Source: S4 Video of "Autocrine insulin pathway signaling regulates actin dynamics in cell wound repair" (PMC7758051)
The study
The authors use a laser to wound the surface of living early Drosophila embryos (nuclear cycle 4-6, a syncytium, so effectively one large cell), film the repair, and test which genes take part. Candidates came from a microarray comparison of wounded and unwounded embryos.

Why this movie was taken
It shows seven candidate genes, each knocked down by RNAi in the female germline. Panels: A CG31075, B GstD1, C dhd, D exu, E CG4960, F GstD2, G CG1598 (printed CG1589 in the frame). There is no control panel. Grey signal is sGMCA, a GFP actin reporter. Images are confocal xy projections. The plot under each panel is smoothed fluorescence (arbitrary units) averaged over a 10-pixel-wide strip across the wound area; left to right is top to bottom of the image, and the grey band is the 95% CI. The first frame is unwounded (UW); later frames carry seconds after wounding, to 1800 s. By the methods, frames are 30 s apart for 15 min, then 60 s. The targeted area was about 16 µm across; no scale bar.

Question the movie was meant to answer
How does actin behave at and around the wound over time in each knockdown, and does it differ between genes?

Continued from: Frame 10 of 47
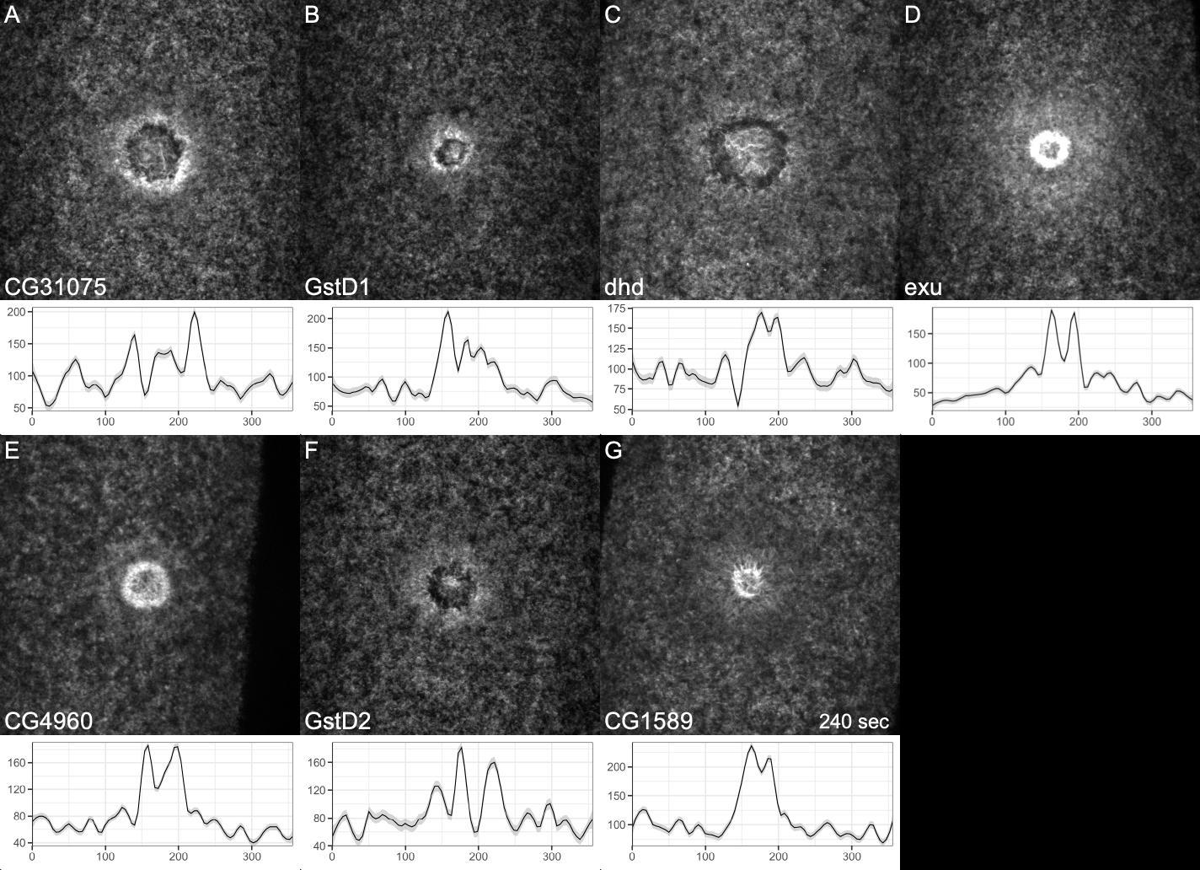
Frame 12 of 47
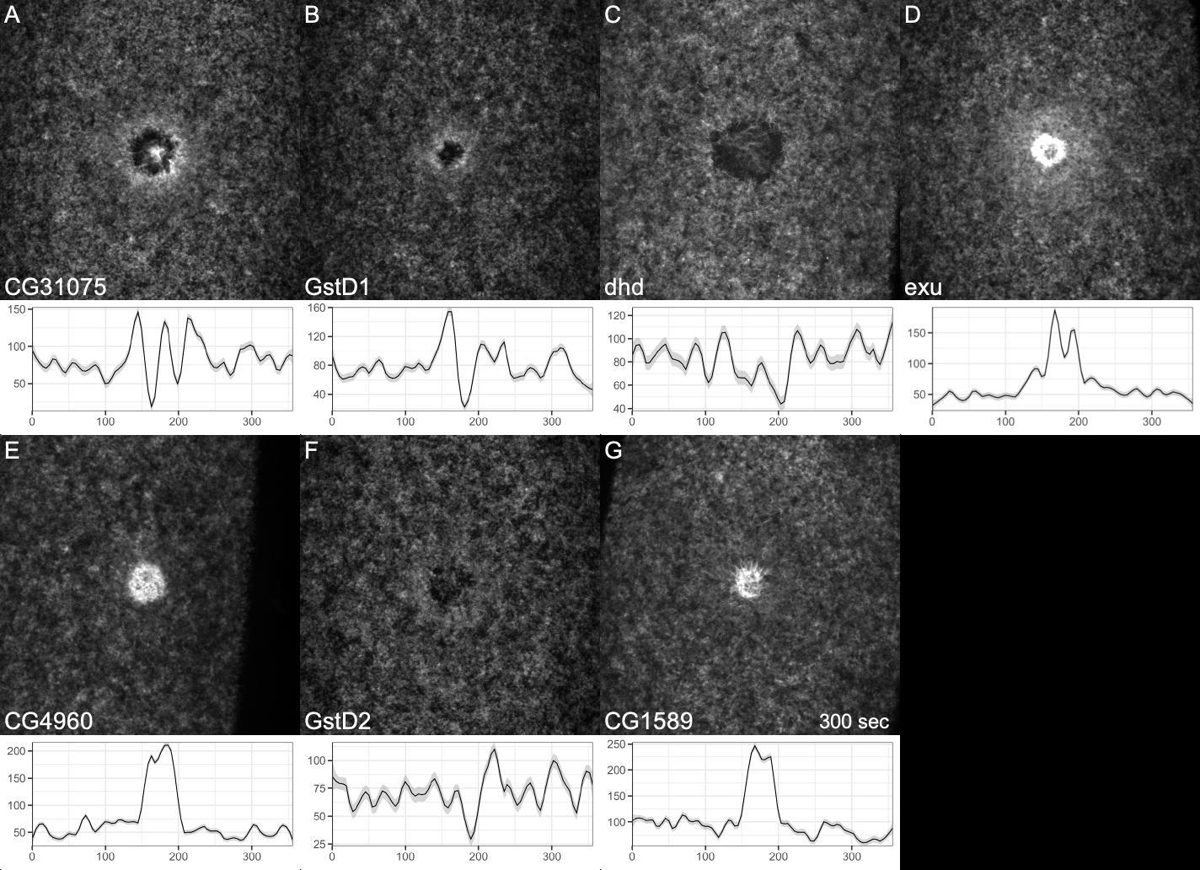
The infilled actin in the four slow embryos proves transient, so its fibrous look was no sign of finished cortex. In dhd the interior falls from about 170 units to 80 or less, leaving faint fibres across a wide hole with no ring. This suggests the mesh is disassembling or sinking out of focus rather than maturing into cortex. GstD1 and GstD2 also lose their patches, mostly by 270 s, their centres dropping to about 20–30 units. CG31075 differs: its patch condenses into a central spot while the actin-poor annulus deepens, as if the mesh contracts away from the rim.

Their rims fade too, and GstD2's halo nearly merges with the cortex, yet the wounds still narrow somewhat. Residual cortical tension or flow may drive this.

The exu, CG4960 and CG1598 embryos keep compact, actin-rich rings. CG4960's peak spacing roughly halves and its interior rises to about 180 units as the ring approaches a disc; exu and CG1598 tighten by about a fifth.

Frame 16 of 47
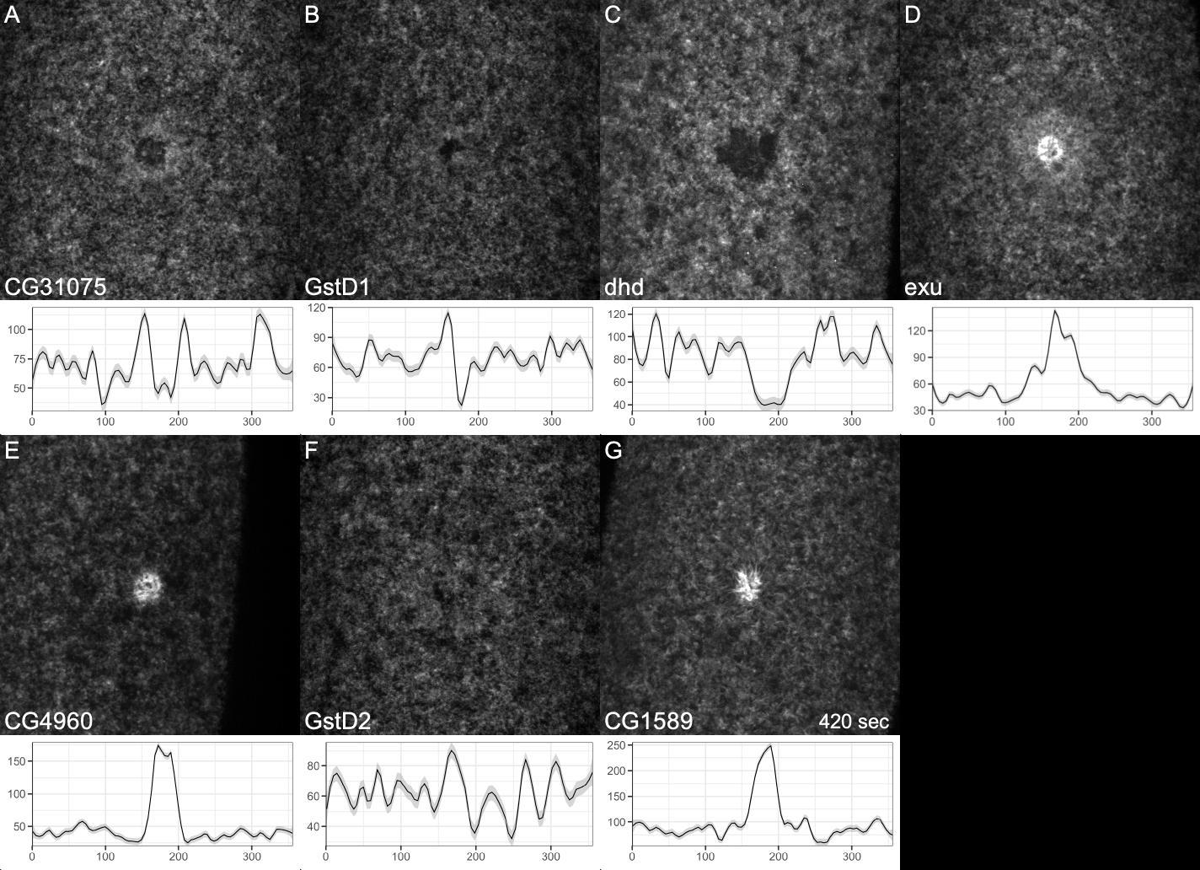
The seven embryos are leaving active closure by different routes. In CG31075 the contracted central spot is gone by 360 s, so that patch was also transient. A finer, more even mesh then begins to refill the hole, the centre rising from roughly 20 to 45–50 units as the rim weakens and peak spacing narrows by about a fifth; this is still below the surrounding cortex, so rebuilding is at best partial. GstD2's gap shrinks to a small spot beside the old centre and its ring is gone, so a wound can lose its ring early and still be nearly covered. GstD1 keeps a small, empty hole with a fading rim.

The dhd embryo loses its last interior fibres, leaving a wide, irregular, ringless hole flat near 40 units. It narrows by only about a sixth from 330 to 420 s, so both contraction and cortical replacement seem to be lagging.

CG1598's ring collapses into a spiky cluster with one peak near 250 units, probably puckered by tension. The exu and CG4960 rings shrink further while their peaks fall by about a fifth to a quarter. In exu the nearby cortex dims less than the ring, which points to net actin disassembly as closure finishes. In CG4960 the cortex dims about as much as the peaks, so only the ring's shrinking area argues for net loss there.

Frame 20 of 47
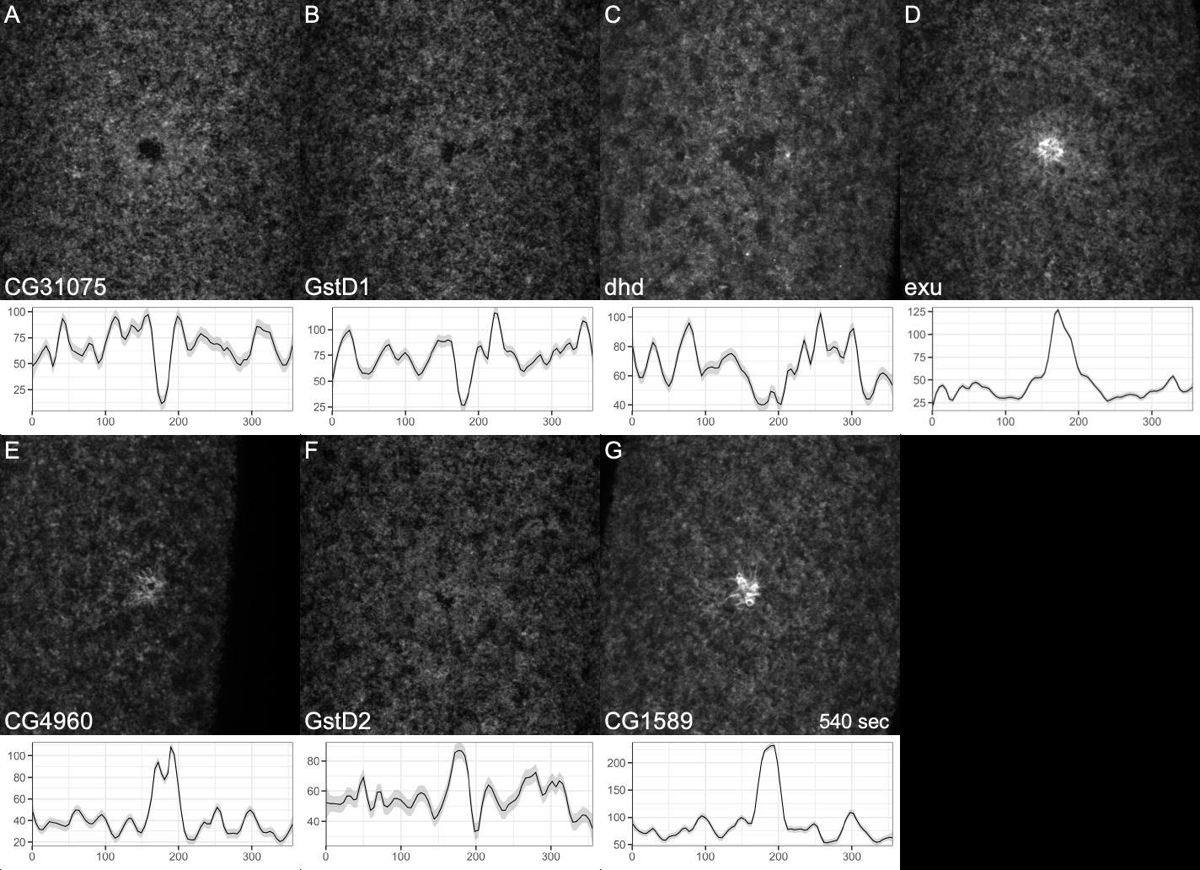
CG31075 loses its second actin infill, as it lost the first. By 480 s its centre has fallen from about 45–50 to near 15 units and stays low, while the hole narrows and its rim merges with ordinary cortex. Actin there is probably assembling and then being disassembled or swept outward, though sinking out of focus could look similar.

The dhd wound edge creeps inward irregularly without a ring, the gap narrowing by over a third but keeping a floor near 40 units. The surrounding cortex also dims, so the shallower dip is not evidence of refilling. GstD1 keeps its small gap, and GstD2 a tiny one.

CG4960 is dismantling its closure structure: peaks drop from about 170 to 108 units while nearby cortex barely dims, as the compact ring loosens into a spiky cluster. The exu and CG1598 embryos lose only about 5–10%, so actin removal after contraction proceeds at different rates, with CG1598's puckered cluster especially persistent.

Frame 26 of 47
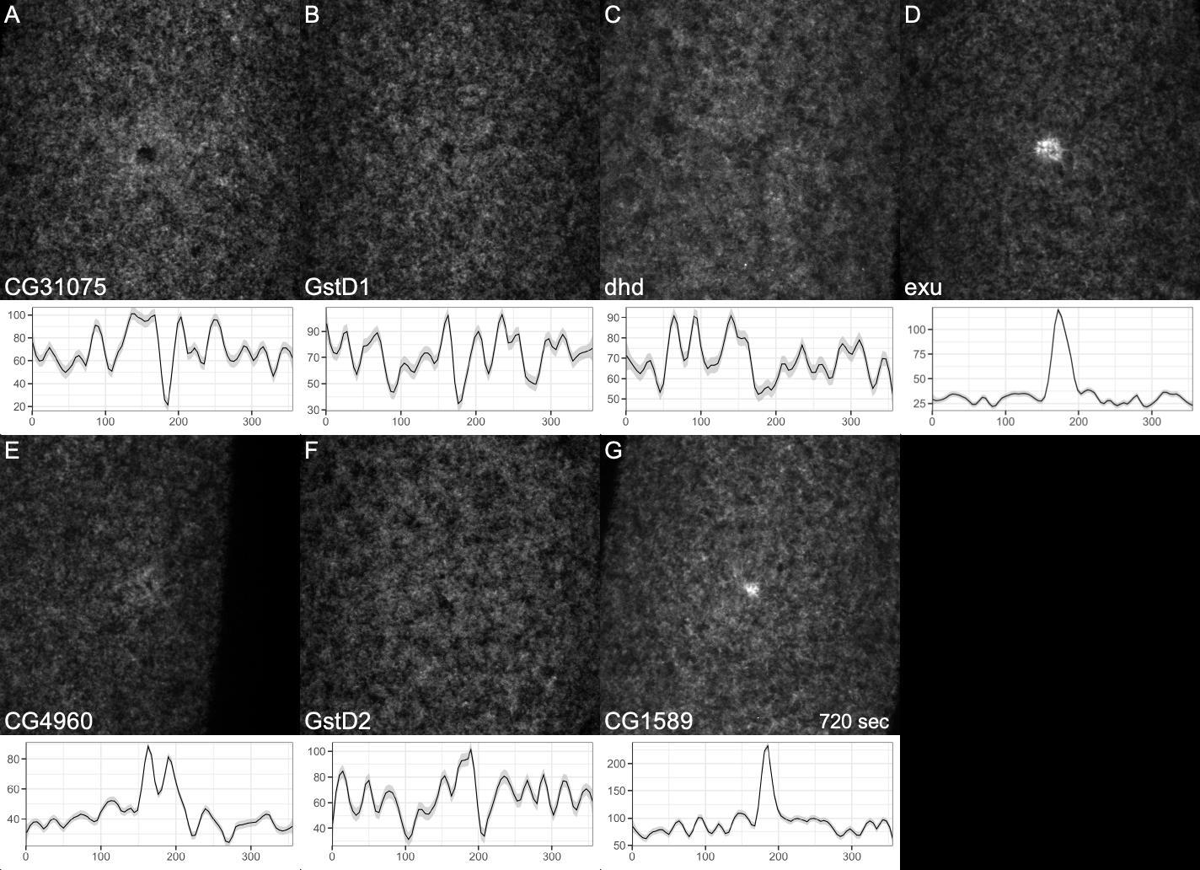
The dhd embryo now rebuilds actin across most of its wound without having formed a contractile ring. From 540 to 720 s the irregular gap shrinks and blends into speckled cortex, while its floor rises from about 40 to 52 units without matching brightening nearby. Late cortical assembly with slow inward flow probably explains this. The earlier lag was therefore a delay, although the region remains slightly actin-poor and earlier infills were lost.

CG31075 and GstD1 narrow their gaps slowly, with floors rising by about 10 units. GstD2 keeps a tiny spot at the wound that is mostly the deepest gap in its mesh, so its cover is not quite complete.

CG1598 resolves its puckered cluster: spikes and small loops disappear, leaving a compact spot. Its peak holds near 230 units while its width roughly halves, so total local actin has probably fallen, favouring disassembly over compaction alone. The exu cluster also condenses and loses its halo, with a nearly unchanged peak. CG4960 instead disperses, its peaks falling to 80–90 units and spreading slightly apart, as though the closure structure is relaxing as it dismantles.

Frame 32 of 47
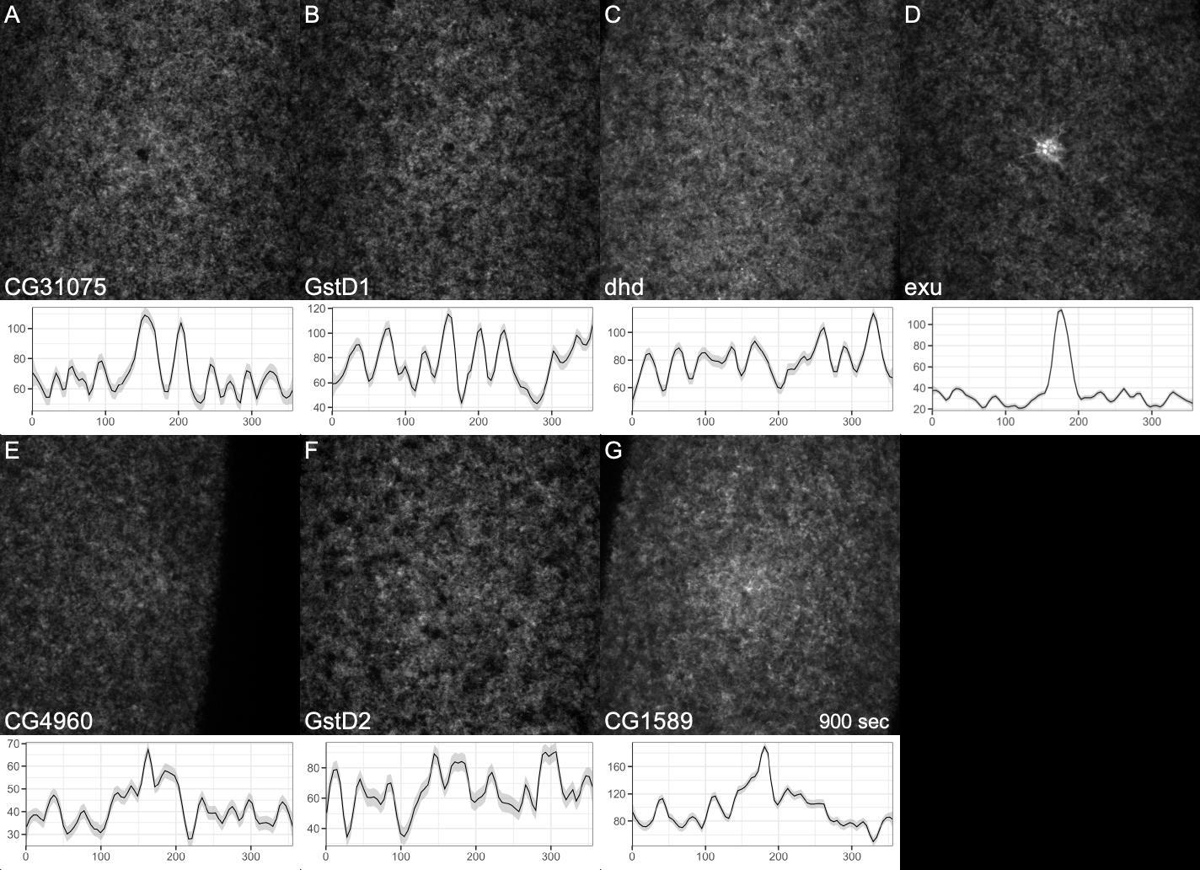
The dhd embryo finishes covering its wound: the remaining actin-poor zone disappears into cortex of ordinary intensity, supporting slow replacement of the cortex without a contractile ring. CG31075 keeps a tiny hole that covers little more than half its earlier area but is still almost as empty, at under a third of local cortex; the rise in its profile dip from about 22 to 60 units mainly reflects the hole sitting just beside the sampled strip. GstD1's residual spot nearly matches ordinary cortical gaps, and GstD2's is lost as its whole cortex coarsens, perhaps through cell-cycle remodelling or a focus change.

The three ring-forming embryos dismantle closure actin at different rates. CG4960's peaks fall to about 60–67 units as its patch spreads, but the patch is still 1.3–1.4 times nearby cortex and its total excess hardly changes, so filaments are probably dispersing rather than vanishing. CG1598's spot shrinks and drops from about 230 to 190 units while a broad actin halo strengthens around it, probably local cortical assembly or filaments relaxing outward, although embryo curvature could contribute. The exu cluster barely fades, still over three times nearby cortex, and its fine radial fibres become clearer, so its clearance appears stalled and the cortex may still be under tension.

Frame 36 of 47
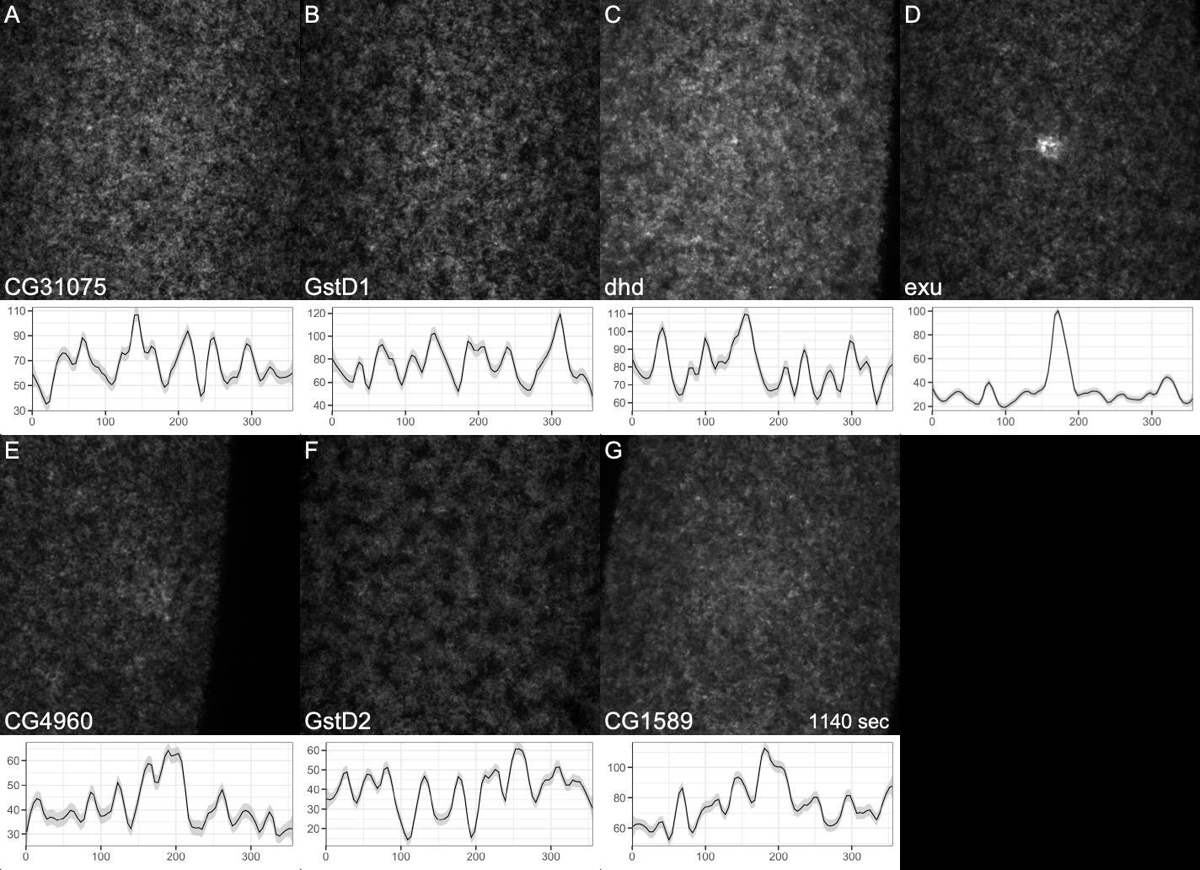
The leftover closure actin is cleared unevenly, while the last actin-poor gap grows fainter without closing. CG31075's tiny hole shrinks and shallows to about 0.4 of local cortex by 1140 s but is still the deepest spot in its mesh. GstD1's last gap has merged into the mesh by 960 s, and the dhd repair stays covered.

CG1598 dismantles its remnant fastest, mostly after 1020 s: its peak drops from about 190 to 112 units and the compact spot gives way to a few fine fibres, then to a faint patch. The halo fades too, so filaments are probably being disassembled rather than just relaxing outward, though general dimming contributes. The exu cluster has lost most of its radial fibres, perhaps as tension eases, but remains about three times nearby cortex. CG4960 keeps a small spiky patch at about one and a half times nearby cortex.

GstD2's whole cortex breaks into spaced actin patches and dims by about a third, and GstD1's mesh begins to open similar gaps away from the wound without dimming. Cell-cycle remodelling could cause this, as could focal drift; it is not confined to the wound.

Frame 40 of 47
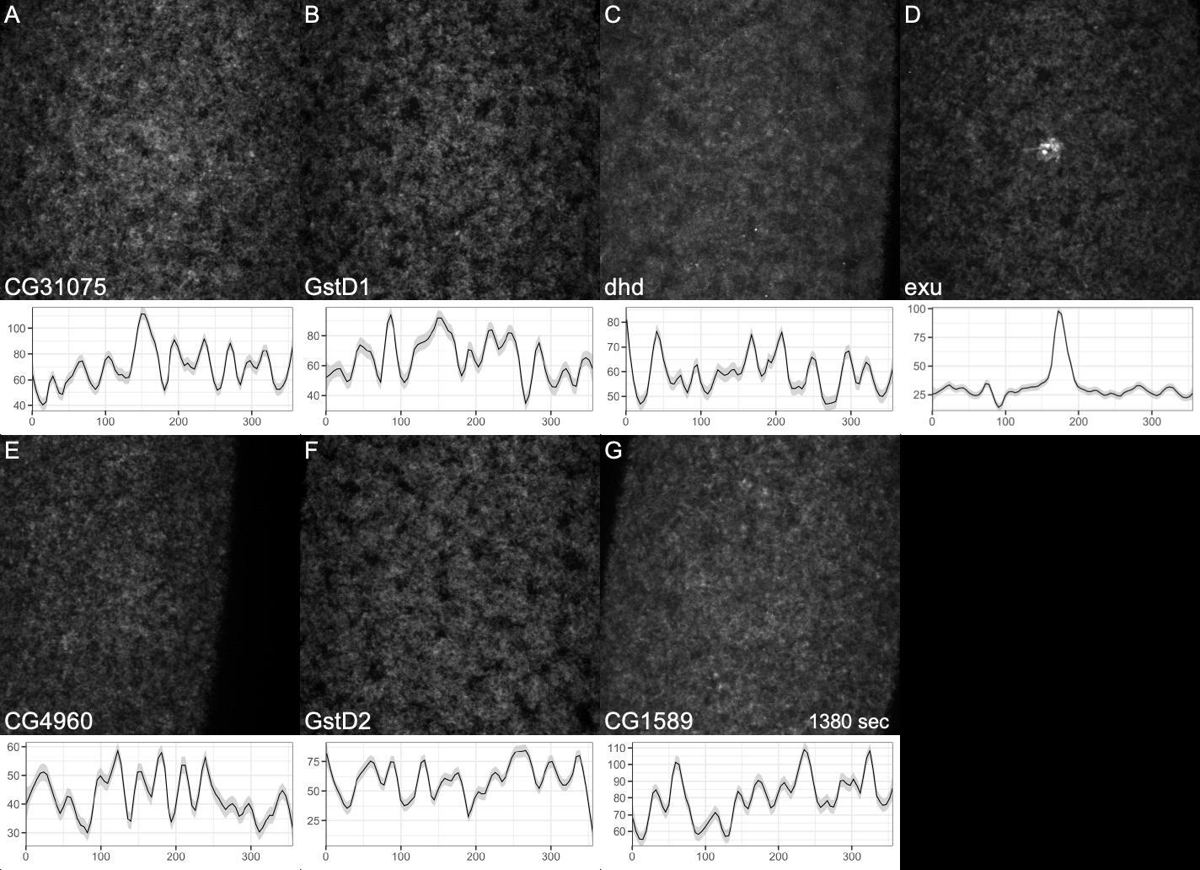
The last ring-derived actin merges into ordinary cortex in two embryos, leaving exu as the one that fails to clear it. CG4960's spiky patch, still up to about 70 units at 1200 s, disperses into the speckle, and by 1380 s its profile has no distinct peak, though the area stays about a quarter brighter than nearby cortex. CG1598's faint patch and halo also even out, so both are probably restoring normal filament turnover. The exu cluster holds near 98 units, about 3.5 times nearby cortex, and keeps bright puncta and a fine side fibre. Its filaments may be unusually stable or continually renewed; this embryo alone cannot assign that to Exu loss.

CG31075's central spot becomes faint enough to match ordinary gaps in its mesh. GstD1's cortex keeps opening actin-poor gaps everywhere, so loss of mesh continuity there is not a wound effect.

GstD2's cortex regains its signal, rising from about 15–60 to 30–84 units while keeping spaced gaps, so its earlier dimming was reversible and not progressive bleaching. The dhd cortex does the opposite, dimming by about a quarter and losing sharp speckles everywhere. Both changes fit cell-cycle remodelling or focal drift, and neither reopens a wound.

